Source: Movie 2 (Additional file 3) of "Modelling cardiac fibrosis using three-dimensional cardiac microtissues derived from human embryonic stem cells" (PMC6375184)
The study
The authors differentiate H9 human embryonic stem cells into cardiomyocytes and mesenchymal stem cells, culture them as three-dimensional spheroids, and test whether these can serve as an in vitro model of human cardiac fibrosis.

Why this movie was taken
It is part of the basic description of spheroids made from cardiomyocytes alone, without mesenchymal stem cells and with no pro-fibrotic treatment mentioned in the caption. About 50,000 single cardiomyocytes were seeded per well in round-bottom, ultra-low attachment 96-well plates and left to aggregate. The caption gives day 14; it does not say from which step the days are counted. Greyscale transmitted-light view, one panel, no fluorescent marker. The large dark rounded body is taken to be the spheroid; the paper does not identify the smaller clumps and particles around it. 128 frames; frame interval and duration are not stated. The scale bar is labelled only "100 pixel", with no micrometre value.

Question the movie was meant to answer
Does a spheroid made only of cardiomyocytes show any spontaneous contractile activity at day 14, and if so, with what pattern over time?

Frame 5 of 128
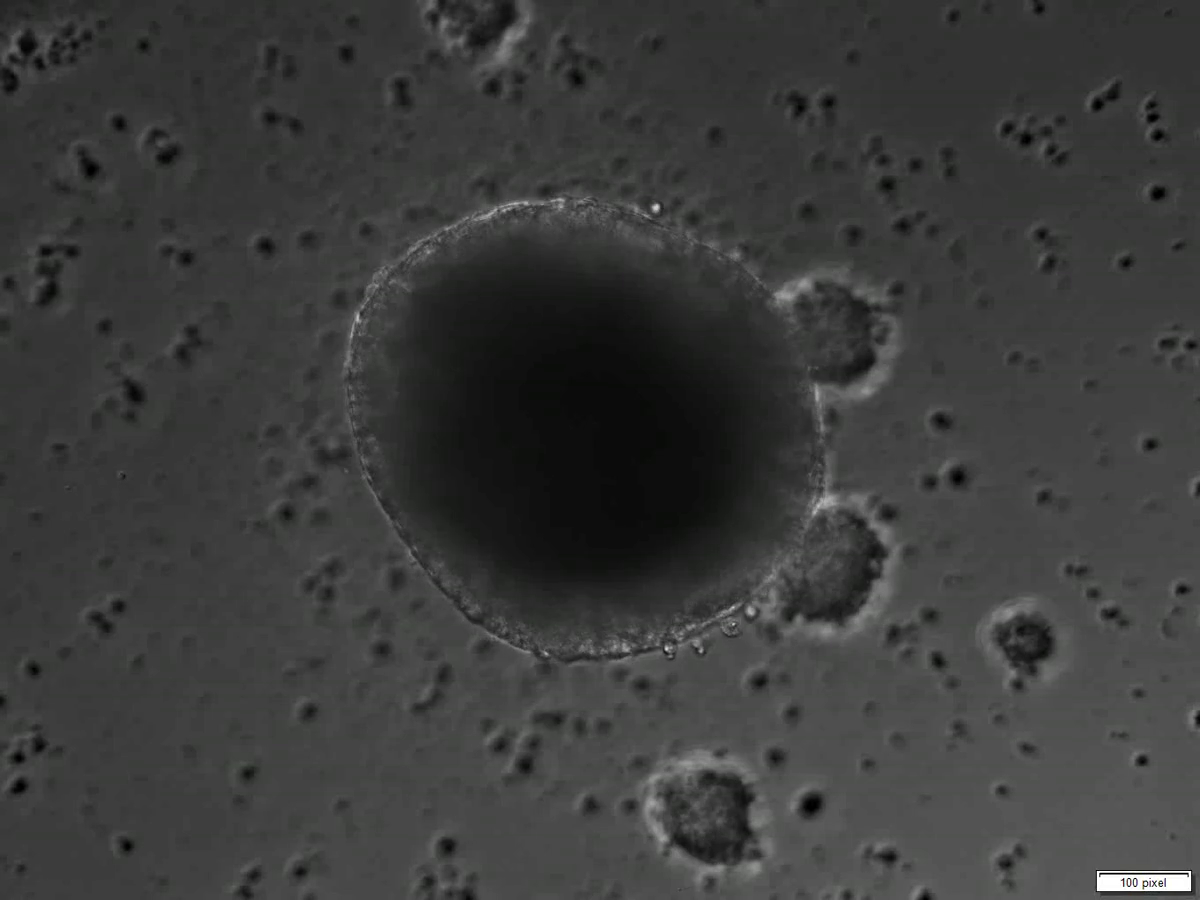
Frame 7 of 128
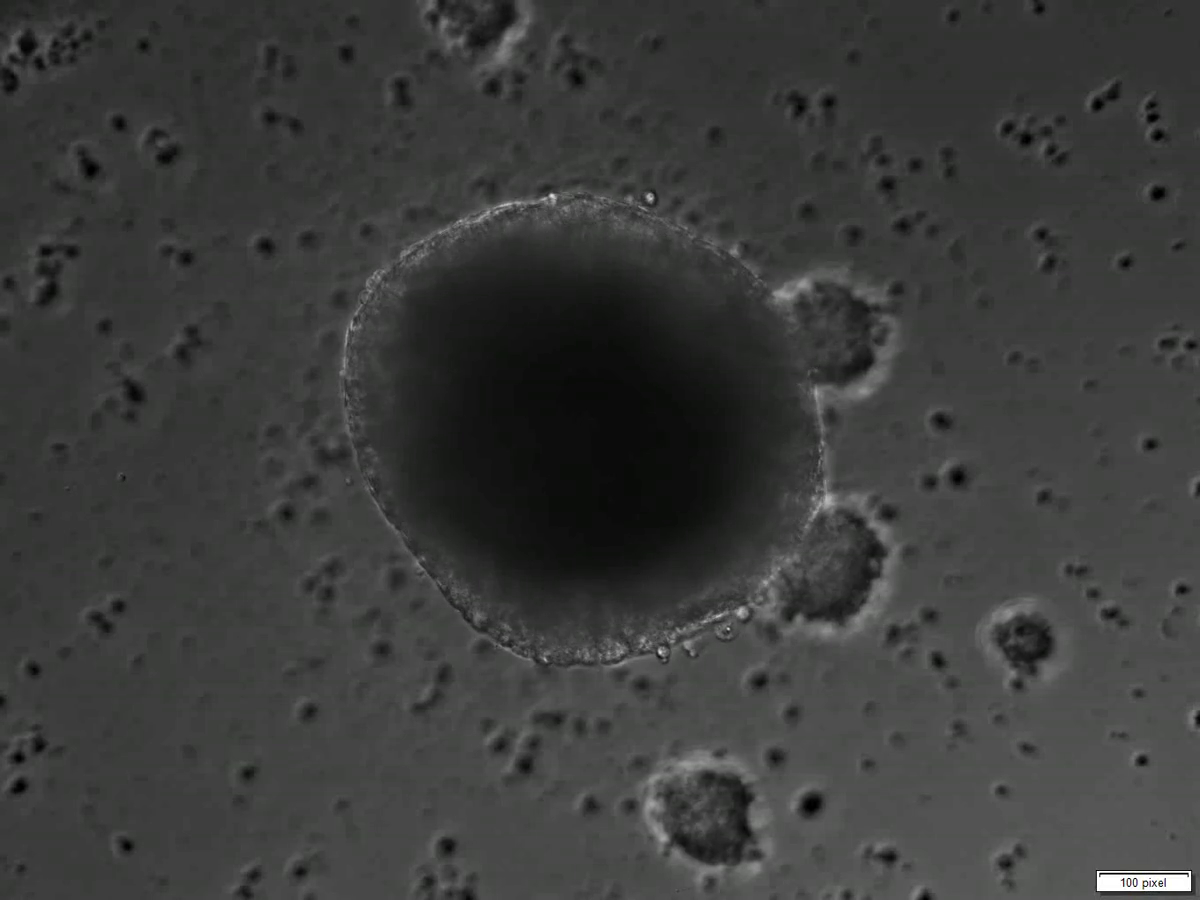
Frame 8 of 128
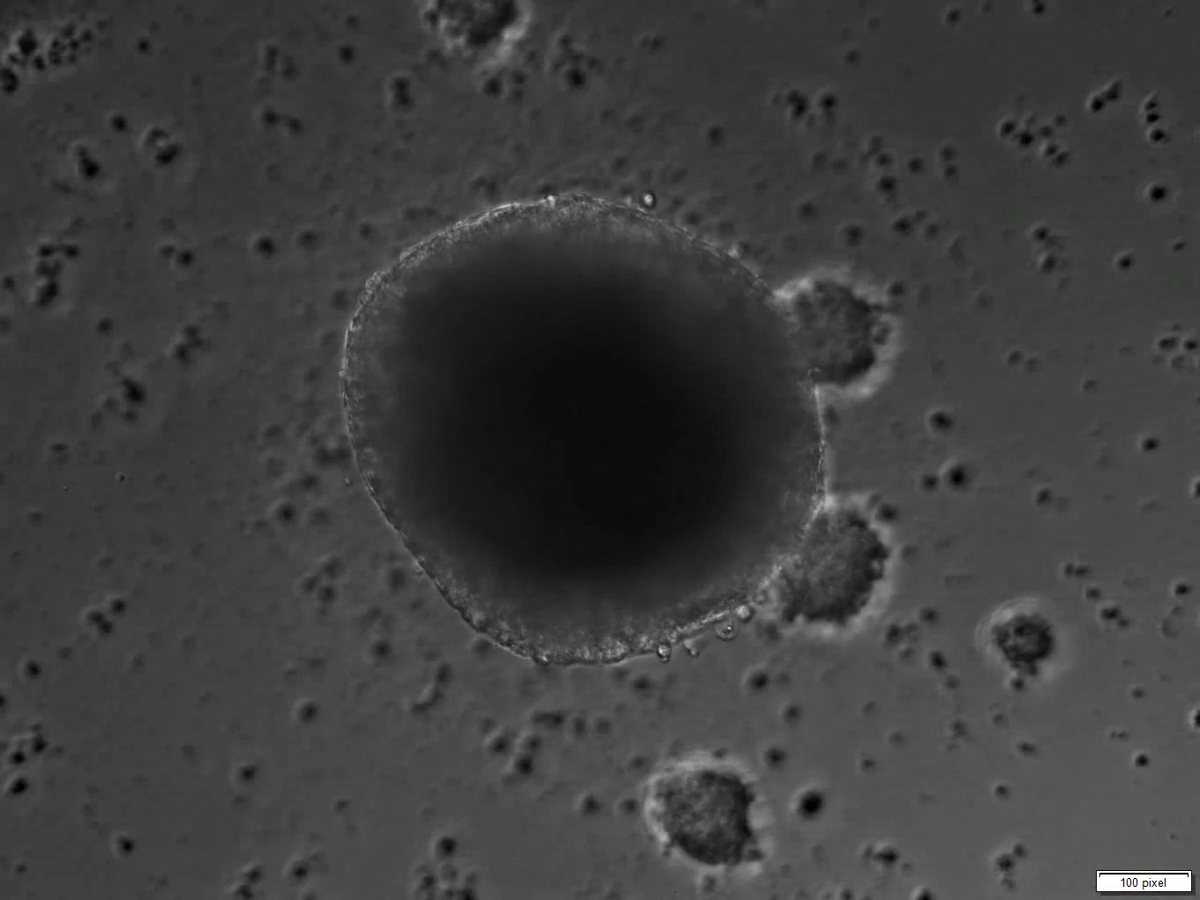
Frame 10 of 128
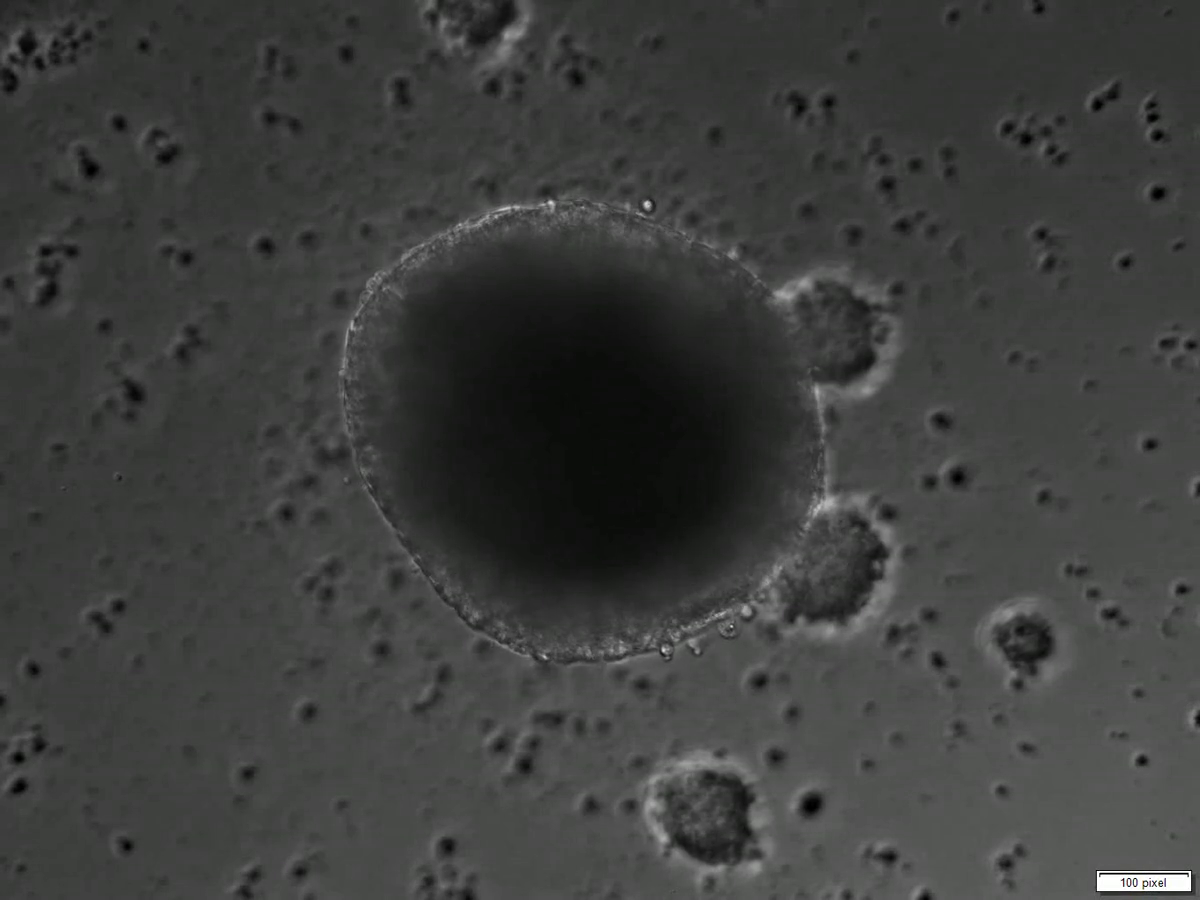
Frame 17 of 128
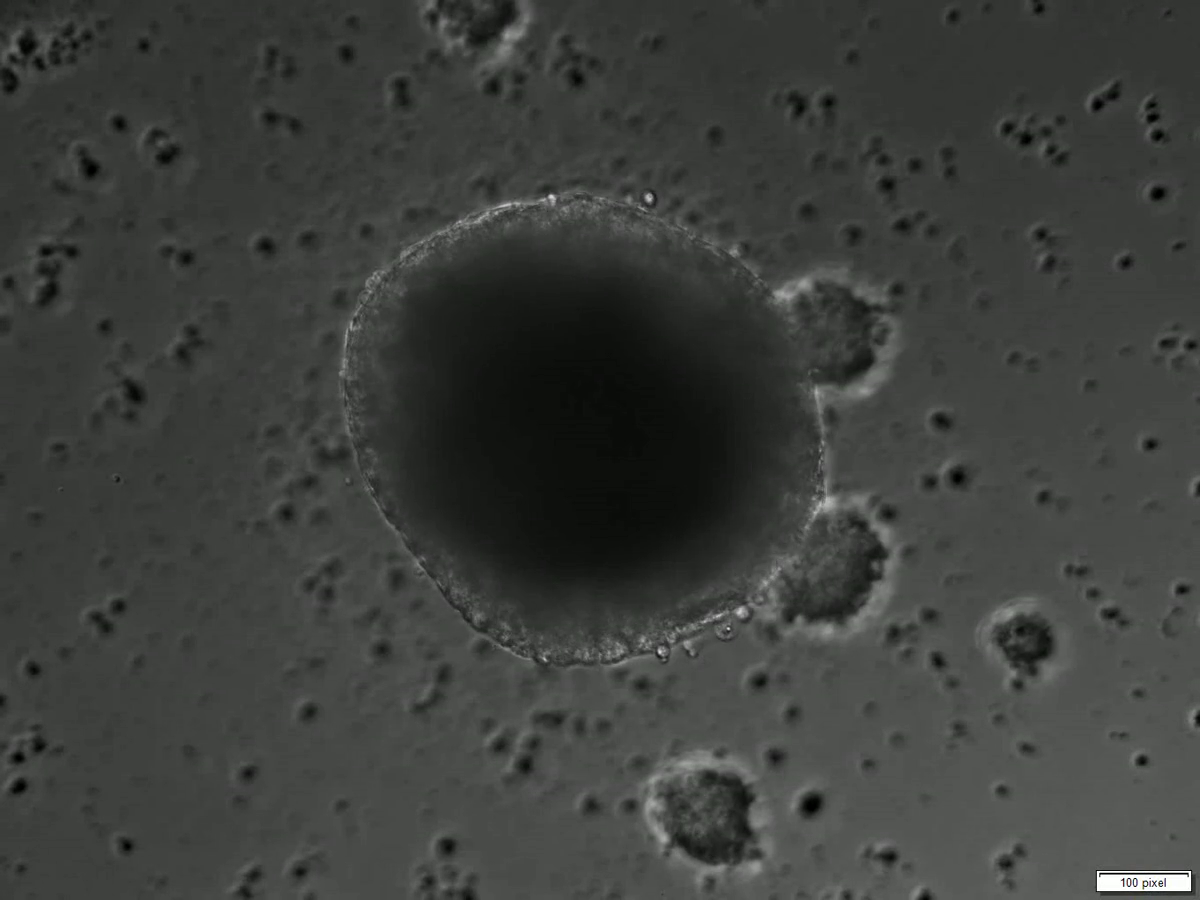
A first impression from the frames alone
The spheroid widens in projection at each probable contraction. Seen: at each of the 14 strokes the rim jumps outward from near-stillness and returns more slowly. Earlier notes measured an area gain of about 1.5-1.8%. Known: cardiomyocytes shorten when active and tissue volume is nearly constant, so in-plane widening needs shortening along another axis. Inference: active shortening has a strong component along the viewing axis, from cell alignment, gravity-induced flattening or contact with the dish. The spheroid would then be mechanically anisotropic, and assays that score beating as a drop in projected area would get the sign wrong. The reading of outward as contraction is itself unproven.

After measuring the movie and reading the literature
Heart-cell ball gets wider when it beats
In all three independent recordings from one study, balls of beating human heart cells looked about 1% larger during the outward stroke of every beat, which is probably the contraction, and in the main movie one part of the edge shortened by about 9% while other parts lengthened.

What cannot be tested comes first: there is no calcium signal, side view or fibre stain, so neither the cause nor the active phase is proven.

A ball of heart muscle might be expected to look smaller when it contracts. Here its outline grows and shrinks once per beat, in 14 of 14 beats, by 1.33 +/- 0.03% with dense flow and 1.9% with patch tracking. Debris stays still, so this is not drift.

Is the wide state contraction? The main movie beats too fast to settle it, and its vertical shift even lingers in the wide state. The other recordings are clearer. MOESM2 and MOESM4 rest at a steady small area for 62% and 79% of frames and leave it by brief enlargements, +1.5% in 6 of 6 beats and +0.7% in 9 of 9. I put outward as active at about 88%. One point against: in MOESM4 the return is faster than the outward stroke.

The offered cause, shortening along the viewing axis, is only partly supported. The rim does not expand evenly: 55% follows the area trace and 19% opposes it. In the main movie one arc shortens 8.7 +/- 0.3% and its neighbour 3.1%, while five other arcs lengthen 1.3-6.5%, each in 14 of 14 beats. Rigid in-plane turning cannot do this. My inference is that one region contracts in the image plane, bulges and stretches the rest. Evidence outside the main movie is weaker: MOESM4 shows shortening of 1.4% and 0.9% in two arcs in 9 of 9 beats, and MOESM2 is undecided because debris spoils tracking. Axial shortening may still occur: MOESM2's core brightens by 4.2% when wide, though the main movie and MOESM4 show no such change. Out-of-plane tilt is untested and may contribute.

The source paper says spheroids beat regularly and plots unsigned traces; the other figures opened are static. The nearest paper, PMC6622471, measures fractional area change but the passages read do not say which state is larger. Uneven strain itself is known from engineered microbundles (abstracts). What remains new is the sign in spheroids and how little the net area change shows of local shortening.

The claim covers three recordings from one laboratory, not cardiac spheroids in general. MOESM4 and MOESM5 are one recording with a two-pixel offset, although labelled untreated and TGF-b1; they count once and cannot be compared as control and treatment.

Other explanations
1. Outward is relaxation. For: points (a) and (b) above. Against: long rests at small area in MOESM2 and MOESM4; flat arc lengths in the narrow state and faster outward stroke in the main movie. ~10%.
2. Whole-body tilt or roll of a non-round body. For: each beat includes 0.84 degrees in-plane rotation and ~4 px translation, satellites hold the right side, MOESM4 rim also slides around. Against: affine motion explains 60% of rim displacement; rigid in-plane turning keeps arc lengths; 9% foreshortening would need ~24 degrees of tilt (inference). Out-of-plane tilt is untested. Contributes; main cause of widening ~15%.
3. Focus or halo change. For: rim sharpness varies with phase (low precision). Against: texture tracking gives the gain too, debris is steady, edge kymographs show outward shift on most, not all, lines. ~5%.
4. Axial alignment, gravity flattening or dish contact as main cause: single view, untested. ~25%; not exclusive of uneven contraction.

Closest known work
Nearest: PMC6622471 (passages opened). Same: fractional area change of beating hiPSC cardiac organoids between contraction and relaxation. Differs: reported as an amplitude; passages read do not say which state is larger; no arcs tracked. 
PMC4922542 (passages): edge detection and calcium on gelatin-attached microtissues; no outward contraction in passages. 
PMC7033479, PMC13750404: MUSCLEMOTION amplitude on spheroids. PMC5618030: fraction of moving pixels, unsigned. PMC10643565: 3D contractility of CM clusters in hydrogel; no widening found. PMC12079401: beat frequency. All passages only. 
PMC10965069, PMC13492994: not opened, abstracts: subdomain deformation and heterogeneity in cardiac microbundles, so uneven regional strain as such is known. 
Left as new: the sign (larger when active) in spheroids, and arc shortening several times the net area change. Six searches; absence is not proof.

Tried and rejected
1D radial matching jumped at several angles; replaced by flow and 2D templates. Single-precision brightness folds repeated in double. Core brightness as thickness gauge: inconsistent across movies. Whole-outline widening: rejected for a regional pattern. TGF-b1 versus control: rejected, one recording. The mistracked 9-degree patch was dropped from the area polygon and the arc restarted at 15 degrees, still +6.5%. In MOESM2 patches near 114-174 degrees mistracked in debris, so its tracked area gain (0.96%) is weaker than the threshold value (1.46%), and arcs at 80-200 degrees are not used.

